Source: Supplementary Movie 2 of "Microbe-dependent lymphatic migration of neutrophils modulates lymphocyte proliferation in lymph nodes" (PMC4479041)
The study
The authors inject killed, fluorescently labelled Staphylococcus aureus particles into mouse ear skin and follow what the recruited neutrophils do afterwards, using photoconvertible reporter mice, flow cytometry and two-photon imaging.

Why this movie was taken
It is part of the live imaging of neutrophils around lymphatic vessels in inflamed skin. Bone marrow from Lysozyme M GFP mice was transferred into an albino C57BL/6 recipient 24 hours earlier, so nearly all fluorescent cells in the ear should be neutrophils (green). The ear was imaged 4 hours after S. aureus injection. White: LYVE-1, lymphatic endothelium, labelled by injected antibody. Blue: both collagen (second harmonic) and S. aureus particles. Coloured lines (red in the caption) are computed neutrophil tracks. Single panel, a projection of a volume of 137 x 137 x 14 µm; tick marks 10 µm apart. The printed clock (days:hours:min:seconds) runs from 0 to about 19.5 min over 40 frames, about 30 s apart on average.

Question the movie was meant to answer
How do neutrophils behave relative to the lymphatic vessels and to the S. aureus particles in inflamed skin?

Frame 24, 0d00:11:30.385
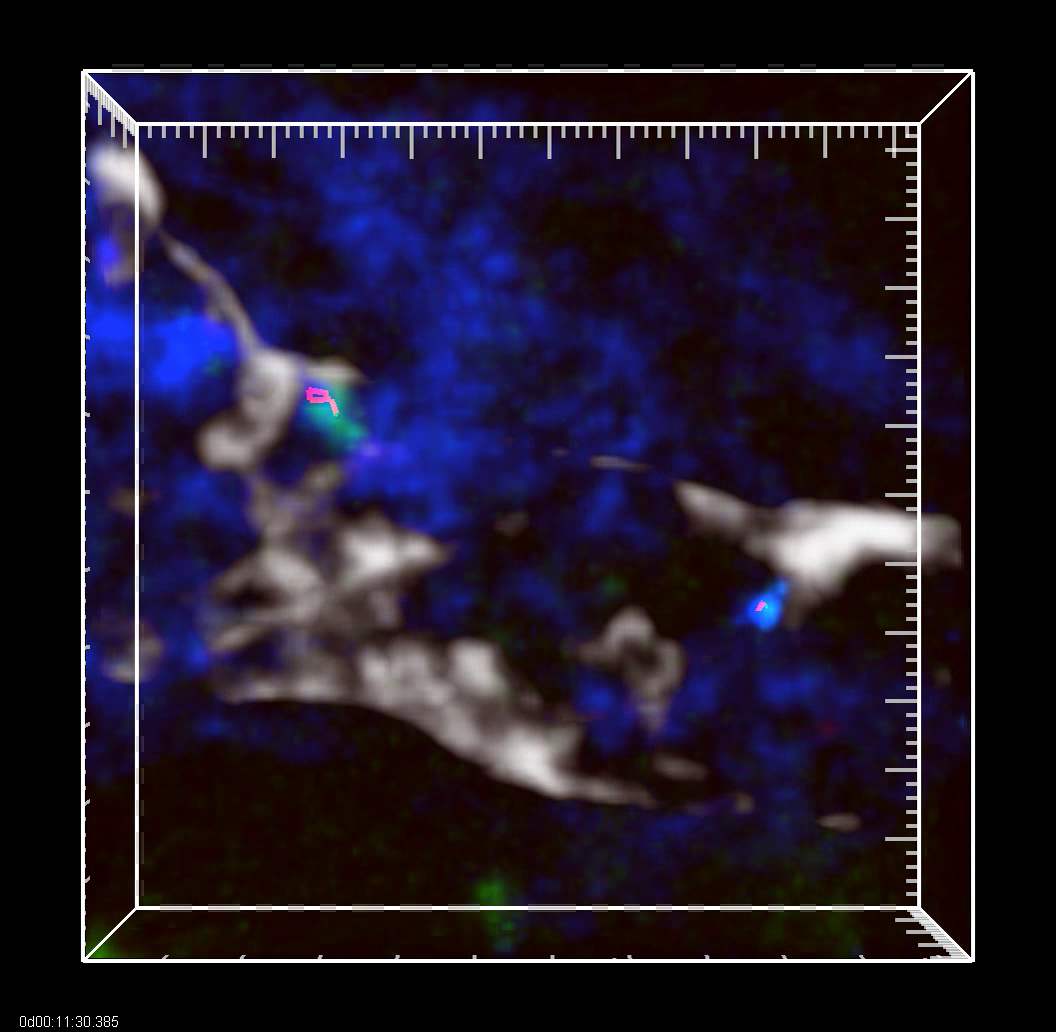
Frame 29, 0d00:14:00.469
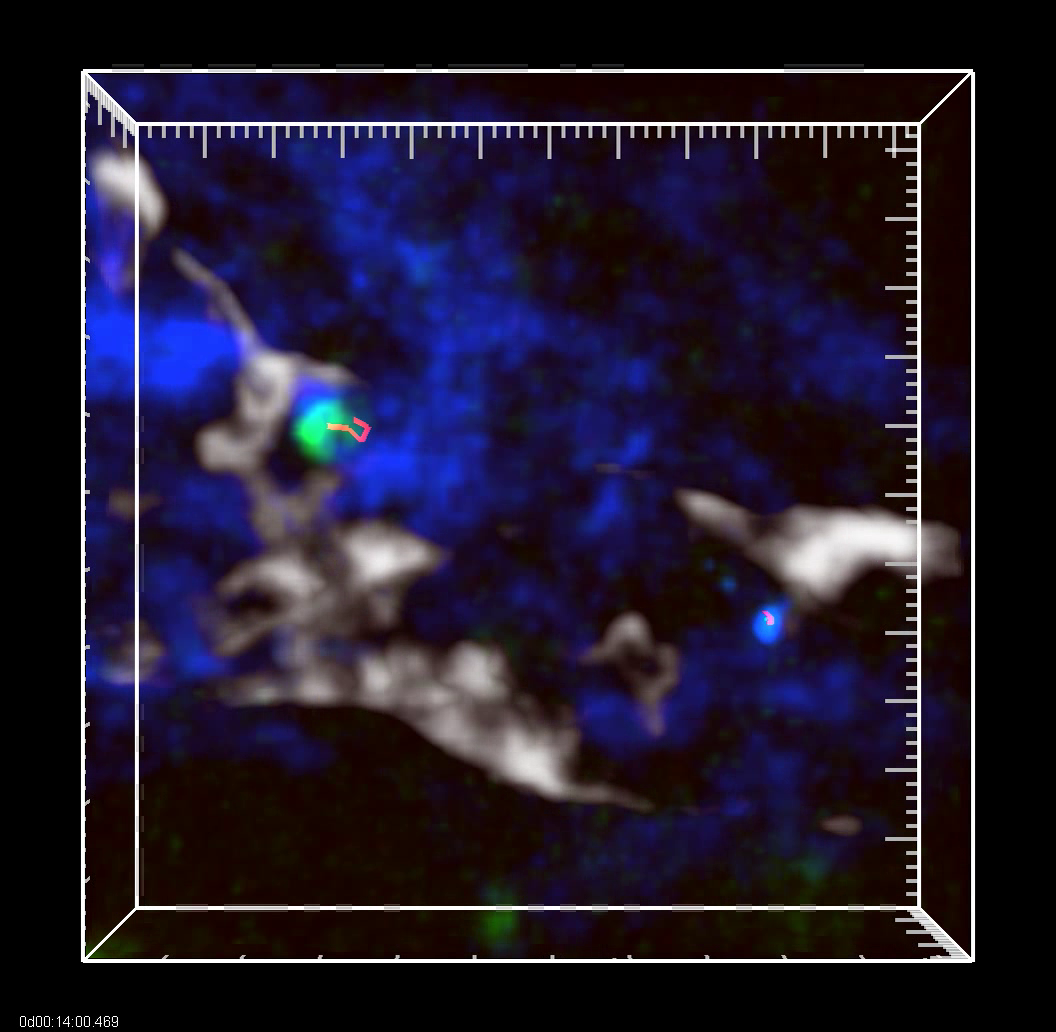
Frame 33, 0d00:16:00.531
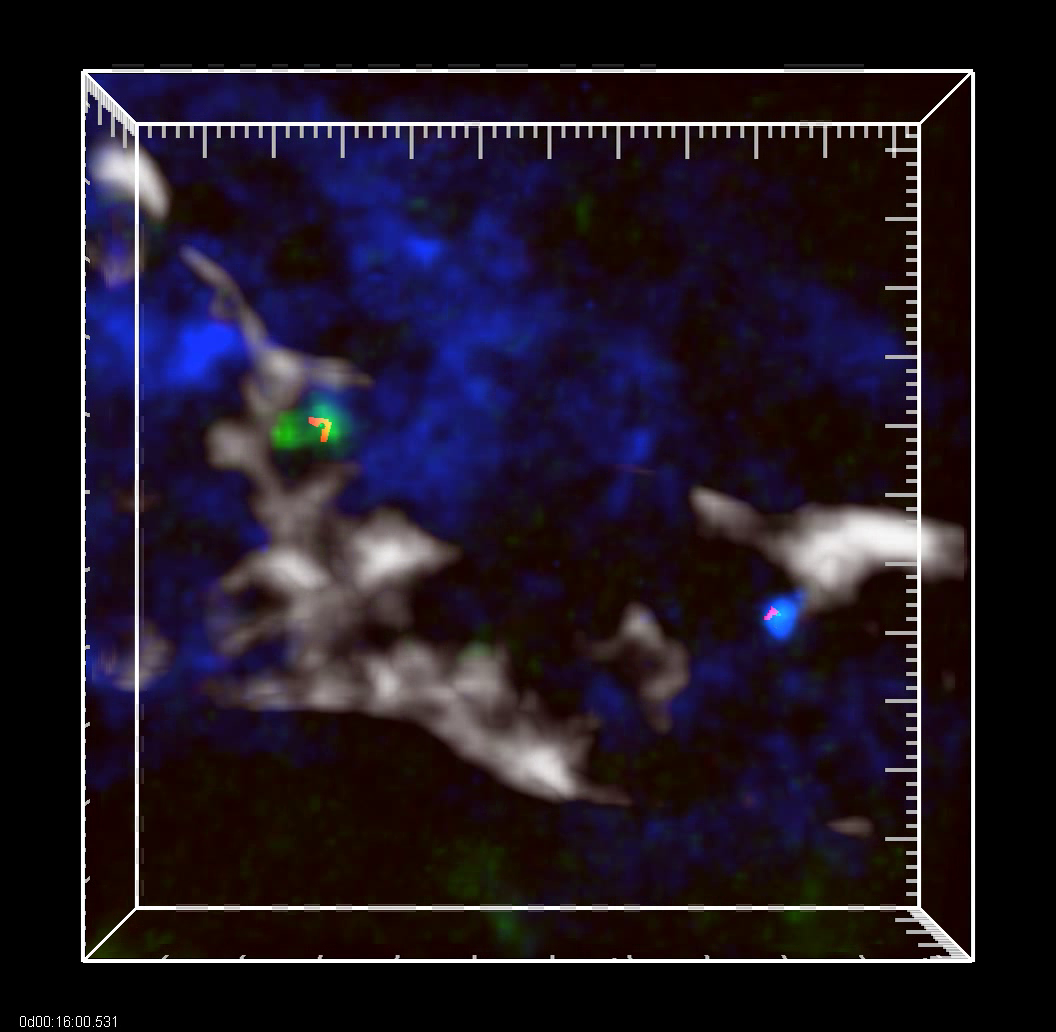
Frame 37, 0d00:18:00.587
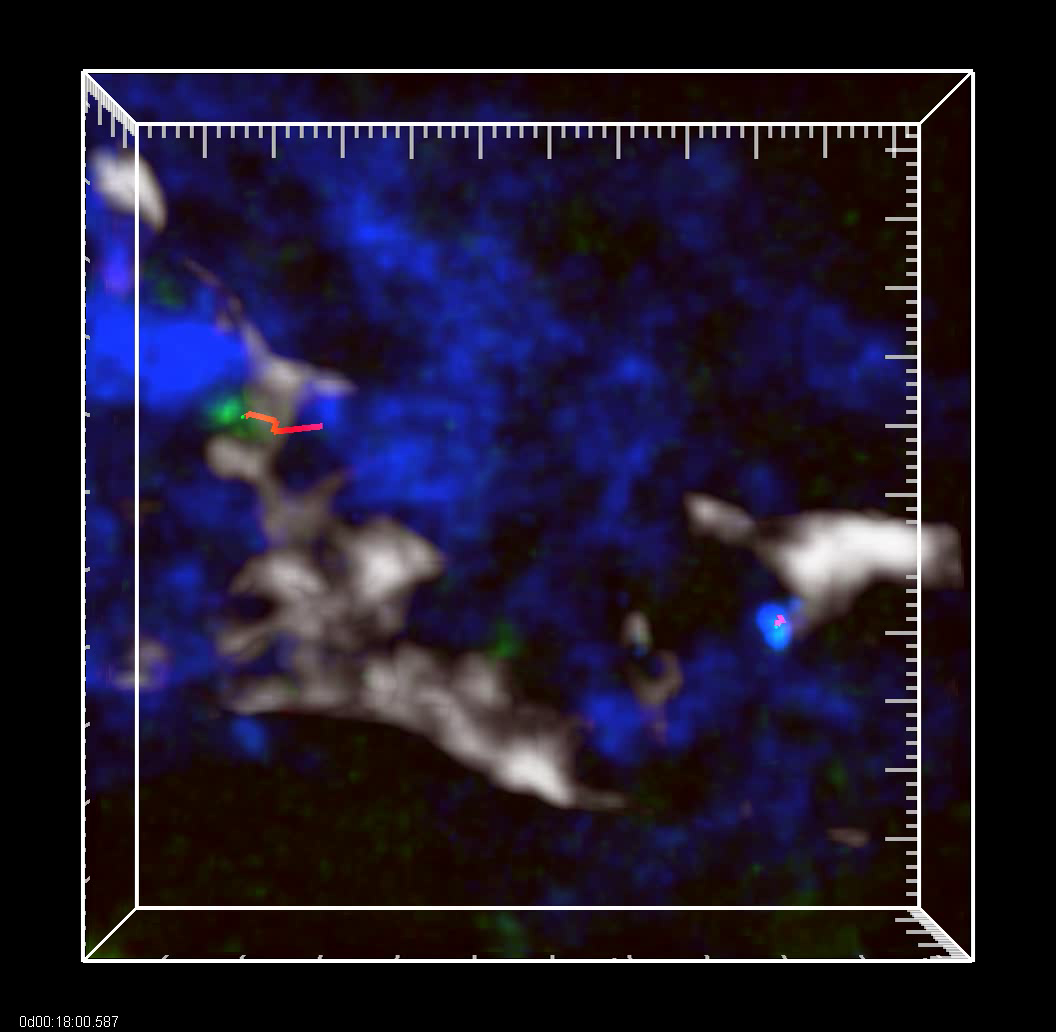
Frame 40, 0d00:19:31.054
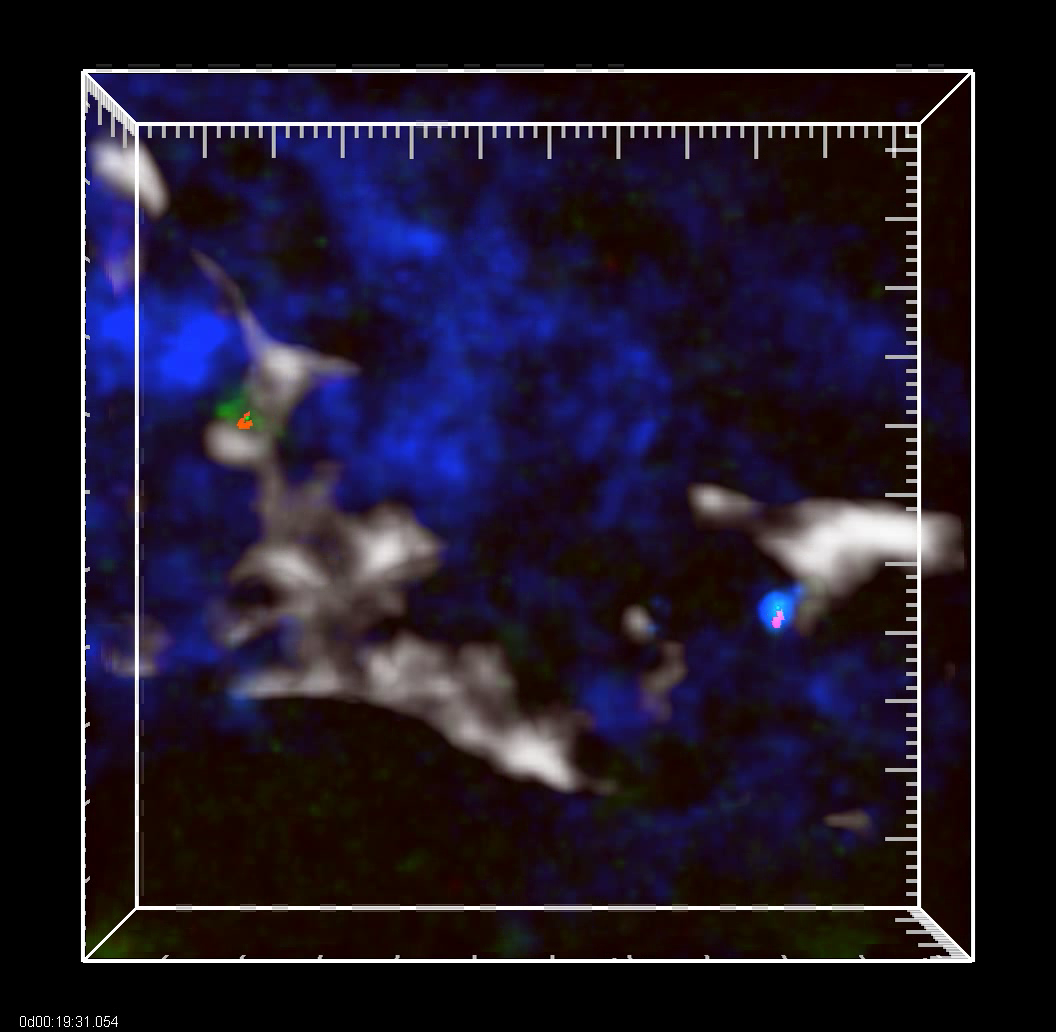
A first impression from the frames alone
Neutrophil takes a dumbbell shape across the projected lymphatic wall, then stalls on the far side. Frames: two GFP lobes at 16:00 come to straddle the LYVE-1 wall at 16:30-17:00 with little signal between them. Most GFP then lies beyond the wall by 17:30-18:00, and it stays beside the gap until 19:31. Known: initial lymphatic junctions are discontinuous and leukocytes squeeze through them. Inference: the cell may be passing through a loose junction after searching the pocket, with its rear or nucleus, or its adhesion, holding it there. If the pocket is lumen, this is an exit from a lymphatic rather than the expected entry. Total GFP falls during the passage, so a path over or under the wall at another depth remains possible.

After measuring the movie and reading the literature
Neutrophil crosses a lymphatic wall's outline, depth unknown
One neutrophil that had been wandering inside the outline of a skin lymphatic appears for two frames as two blobs on either side of a weakly stained stretch of the vessel wall and ends up beyond it, but this flattened and drifting movie cannot show whether it went through the wall, over it or under it.

The question is whether a neutrophil was caught squeezing through the wall of a skin lymphatic, perhaps on its way out. The test that would decide it, an orthogonal section, cannot be run on this projection. All that follows is one event in one cell; the only other movie has none.

The cell does change sides. In frames 34-35 GFP lobes lie on either side of the LYVE-1 ridge, 9.2 and then 6.7 um apart. In frames 29-31 no GFP lies beyond the ridge; in 36-40 it is 78-97%. The far lobe grows as the near one disappears, which favours one cell. It crosses between two bright patches, at a stretch already weak in LYVE-1 before arrival.

Several parts of the first reading do not hold up. The two-lobed shape is ordinary: it occurs in 10 of this cell's 26 frames before the crossing, and in 11 of 40 frames of Movie 1 with a looser detector, where the cell stays in the lumen. Frame 34 has the widest split, but in a dim cell. Straddling starts at 34, not 33. The stall is two minutes at the end of the film. The gap does weaken during the crossing, but to a degree (0.33-0.37) at the 14th-16th percentile of other weak LYVE-1 pixels, so opening by the cell is not shown.

Depth is the main obstacle. The slab is 14 um, sampled every 3 um. Vessel area in it falls 61%, and the upper border has gone by about frame 20, so the 'pocket' may lie above or below the lumen. In the minutes of the crossing the local wall dims and partly recovers while the lower vessel does not. GFP falls sharply at frame 34, though three-fold swings happen elsewhere. I put over or under the wall at about 50%, through it at 35%, two cells at 15%; a true exit at about 14%.

The paper reports no wall crossing. It describes crawling inside the vessel with reversals and cargo; its one orthogonal view is of another vessel, and Supplementary Fig. 3 only supports the cell's identity. The nearest known result is T-cell exit from skin lymphatic capillaries, with squeezing over 2-5 min, not seen for dendritic cells. Neutrophil entry takes about 4.5 min. I found no report of neutrophil exit in the open literature searched. The cell type is all that would be new. An orthogonal section of the original z-stacks along frames 14-40 would settle it.

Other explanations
1. Through a pre-existing gap (about 35%): for and against as in best_explanation.
2. Two cells, the near one leaving the slab as another arrives (about 15%). For: lone GFP spots drift in and out (one at upper left, frames 34-38); total GFP falls at frame 34. Against: no approaching cell seen on the far side before frame 34; near lobe goes as the far one grows.
3. Display, threshold or track artefact as the whole cause (<5%, within the rest). Against: visible in the raw green channel; GFP measured away from the drawn track. Blue stays visible under the cell over collagen, so hiding of LYVE-1 by green is unlikely (inference).
4. Ordinary two-lobed shape rather than a squeeze: compatible with all of the above and likely for the shape itself.
5. The cell opens the gap itself (retraction of the junction), a part of rival 1, about 5%. For: gap minimum falls from about 75 to 29-40 and is 50 at the last frame. Against: same fading in many weak spots (14th-16th percentile) and dimming of the knobs.

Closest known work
NEAREST, PMC6440485 (opened): intravital imaging of inflamed mouse ear skin; T cells, but not DCs, exit lymphatic capillaries back into tissue, visibly squeezing, in about 2-5 min; about 5-10% of intralymphatic T cells per 45 min. Same tissue, direction and time scale; differs in cell type, and there it was counted. What would be left as new is only the cell type (neutrophil), from one unproven event.
PMC5347029 (opened): neutrophils cross lymphatic endothelium in 4.5 +/- 0.6 min and crawl in the lumen in cremaster; entry, no exit in the passages read.
PMC8393351 (opened): review; neutrophils open gaps in lymphatic endothelium by proteolysis and retraction (Rigby 2015, not opened) that serve as hotspots; entry.
PMC6426755 (opened): review; says it is possible that leucocytes exit at intermediate stages to surrounding tissues.
PMC5431648 (opened): in vitro, all cells tested except CD8 T cells migrated poorly from the luminal to the basal side of lymphatic endothelium.
PMC6546724 (opened): review; nothing on neutrophil exit in the passages read.
PMC11294460 (abstract only): DCs cross at multicellular lymphatic junctions.
Searches aimed at exit from lymphatics returned no report of neutrophil exit; they cover titles and abstracts in PMC only.

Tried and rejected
First kymograph line missed the gap and was redrawn. Far-side fractions for frames 32-33 rejected because the track line was taken as LYVE-1. The minimum-ratio window of a check fell on the wall edge, so gap numbers come from a check. Registration of the right-hand region locked on to static ticks and was ignored. A depth jump of the whole stack as the only cause rejected: lower vessel shows no step. The dumbbell as a sign of squeezing rejected: found in 10 of 26 earlier frames and in 11 of 40 frames of Movie 1. Gap opening caused by the cell dropped as a claim: the fading is within that of other weak LYVE-1 pixels. The looser count of 'about half' of earlier frames from a check is replaced by 10 of 26, since it could include neighbouring spots.

